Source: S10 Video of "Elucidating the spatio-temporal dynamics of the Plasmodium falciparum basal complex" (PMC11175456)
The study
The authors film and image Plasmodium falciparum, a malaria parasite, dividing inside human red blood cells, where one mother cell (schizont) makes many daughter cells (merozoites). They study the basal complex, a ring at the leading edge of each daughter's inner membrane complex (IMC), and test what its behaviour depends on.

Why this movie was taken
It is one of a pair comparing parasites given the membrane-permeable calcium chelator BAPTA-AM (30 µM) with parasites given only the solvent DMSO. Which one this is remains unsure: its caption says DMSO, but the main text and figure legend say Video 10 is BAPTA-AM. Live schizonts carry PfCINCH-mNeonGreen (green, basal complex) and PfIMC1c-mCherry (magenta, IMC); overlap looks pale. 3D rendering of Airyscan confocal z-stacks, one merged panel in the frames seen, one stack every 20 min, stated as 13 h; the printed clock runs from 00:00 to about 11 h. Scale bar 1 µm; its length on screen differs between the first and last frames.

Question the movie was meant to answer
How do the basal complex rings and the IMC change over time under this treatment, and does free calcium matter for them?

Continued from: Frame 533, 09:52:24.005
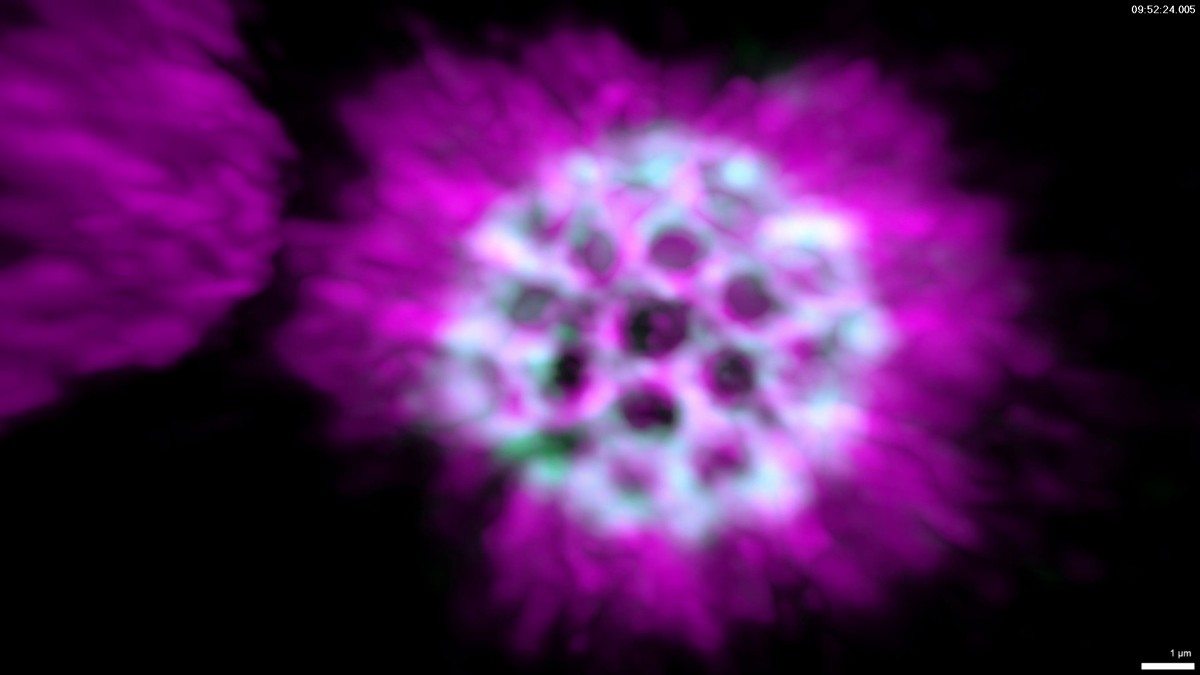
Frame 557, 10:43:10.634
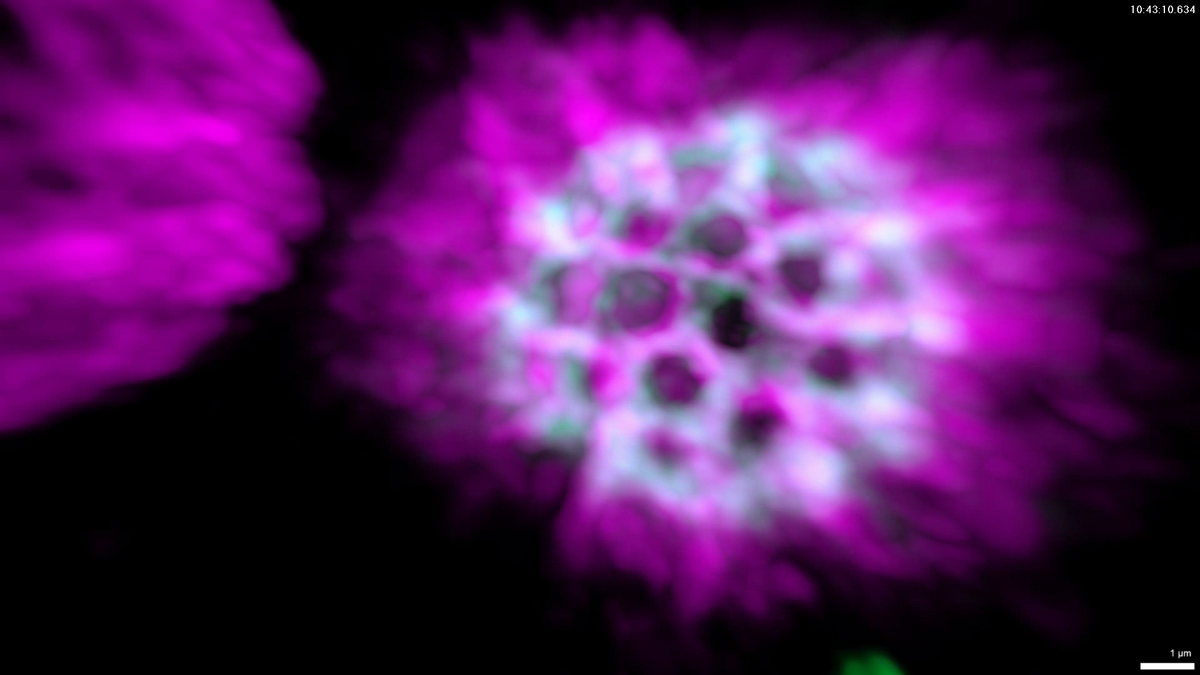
The daughters keep their basal complexes open for another 51 minutes, but the rosette becomes less regular. Until 10:26 most openings can be followed, with the central one wide throughout. By 10:43 that opening is probably the broad ring now hazy inside, while its neighbour has become darker and more angular. Meanwhile a near-side opening narrows to a pale centre at 10:09, fills with mCherry by 10:26, then shows a small dark centre again. Such reversals fit turning or deformation that exposes different depths of IMC, not a committed closing step.

By 10:43 daughters beside the notch lose their clear ring outlines and show PfIMC1c-filled patches, while rims on the opposite side stretch into bands. A turn of the schizont is likelier than ring breakdown, because many PfCINCH rims remain. The notch's PfCINCH patch shrinks again, and a PfCINCH-positive body appears well outside the rosette, probably debris or another parasite.

Fringe and outside mass brighten together, so no new IMC loading can be inferred. No daughter visibly separates, which fits stalled development without identifying the treatment.

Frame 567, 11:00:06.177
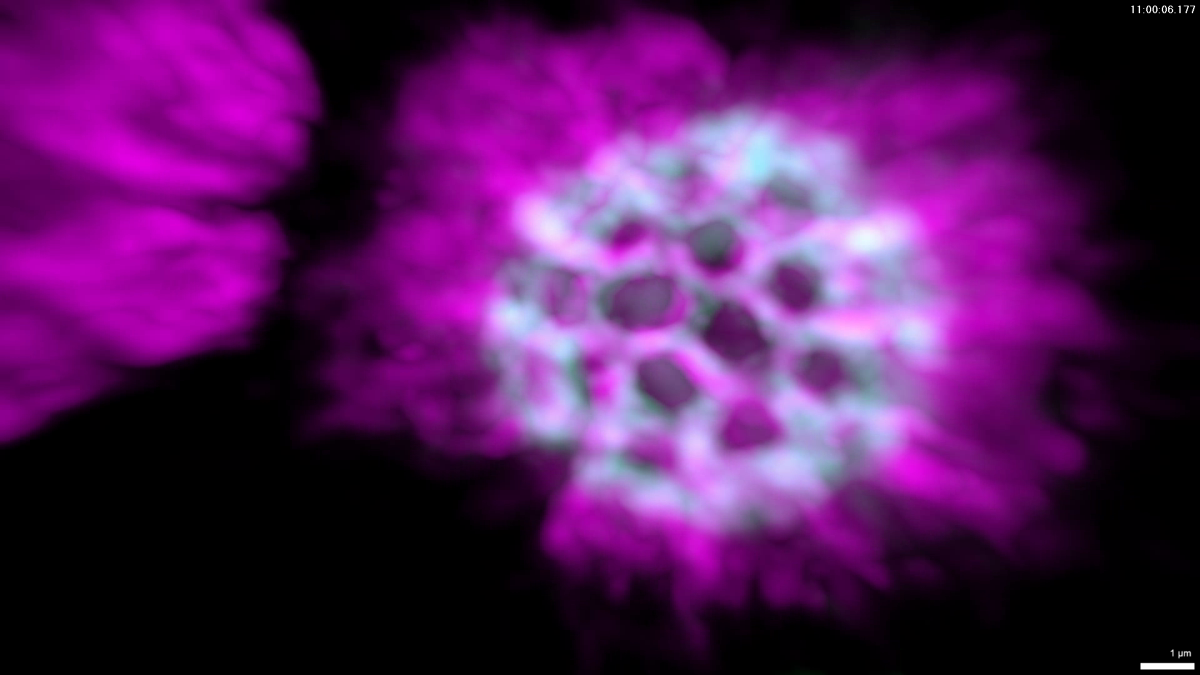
The daughters keep their basal complexes open at 11:00, and several reshape together rather than narrow. The central opening is now a broad oval with less haze, its dark, angular neighbour is wider, and a ring toward the near side is larger and polygonal. Another near-side opening has gone from dark to PfIMC1c-filled at similar width. This mix fits compliant rings turned slightly or pressed together, with different depths of IMC wall behind them, rather than closure.

Beside the notch, an elongated PfCINCH rim replaces one of the PfIMC1c-filled patches, supporting my view that those rings had turned or blurred rather than broken down. The outside mCherry mass is now cleft into lobes and still shows no PfCINCH rings; its identity is unknown.

Across 11 hours of printed clock I have seen no coordinated closure or merozoite separation; allowing for the view's own zoom, ring widths end within about a tenth of where they began. In the paired movie, rings start smaller, widen and then close by about 06:30. So this schizont failed at a step its counterpart completed, which fits BAPTA-AM here better than DMSO, but calcium dependence cannot rest on one cell with conflicting labels.

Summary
The daughters of this *P. falciparum* schizont grow side by side. In each, the basal complex marks the leading edge of the extending IMC and, from other work, should widen, then narrow to finish the merozoite. Segmentation is well under way at 00:00, with more than a dozen open PfCINCH rings about 0.8 µm across and almost no visible PfIMC1c. PfIMC1c overlap appears from about 01:08, covers most of the schizont by 02:15 and extends behind the rings as IMC walls by 03:40–04:47, probably reflecting alveolin loading. Squeezed rings at 02:49 reopen by 04:14. By about 05:04 the daughters resemble a rosette, with ring-bearing ends facing a shared centre, and by 05:55 the rings have crowded into that centre, probably because the daughters converged. They persist as a packed, partly polygonal mosaic to 11:00. No coordinated closure or merozoite release is visible. The scale bar becomes unreliable after 01:41, but allowing for the view's own zoom, ring width ends within about a tenth of its starting value. The clock's 39 steps would make 13 hours at the stated 20-minute interval, so it may run short.

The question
Partly, through comparison. Under this treatment, the basal complexes stay assembled and open while PfIMC1c increases behind them; compare 00:00, 02:15, 04:14, 07:03 and 11:00. Narrowing at 02:49 and local filling reverse, so they are not convincing closure, although slow narrowing of single rings cannot be excluded.

The paired movie, captioned BAPTA-AM, does the opposite. Its rings start at roughly half this width, expand, then lose their openings and merge into bright PfCINCH patches by about 06:30, some two hours after PfIMC1c spreads. Here rings stay open nearly nine hours after PfIMC1c spreads. Rings also close in a DMSO control from another experiment in this study. So this imaging does not by itself stop closure, and this cell looks more like the BAPTA-AM one, as the main text says; the two captions may be swapped.

If that is right, ring maintenance and PfIMC1c loading continue under chelation while closure fails, so closure probably needs free calcium. Toxicity or one damaged cell could look the same. Absent release says little about rings, because BAPTA-AM blocks egress itself (PMC3564835). Deciding requires confirmed labels, replicate schizonts and evidence that calcium fell.

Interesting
1. *Compliant rings.* Basal complexes flatten, become angular and round up again, which could mean they carry load without being rigid. Confidence is moderate, because tilt and the moving rendered view also change their outline. Faster isotropic imaging and laser cutting of single rings could test this.

2. *PfIMC1c lags PfCINCH.* Rings are complete before PfIMC1c is obvious, here and in the paired movie, so the alveolin network may mature after the leading edge is built. I am fairly confident of the order of signals, less so of the cause, since expression timing, mCherry maturation and display scaling could contribute. Calibrated intensities, swapped tags and a second IMC marker would help.

3. *IMC build-up without closure.* PfIMC1c walls become prominent while rings remain open for hours, so IMC assembly and ring closure may be separable. Confidence is moderate for the contrast with the paired movie, low for its cause, because this is one cell. Chelator washout and membrane, nuclear and residual-body markers could show whether closure resumes and whether cytokinesis has truly stopped.

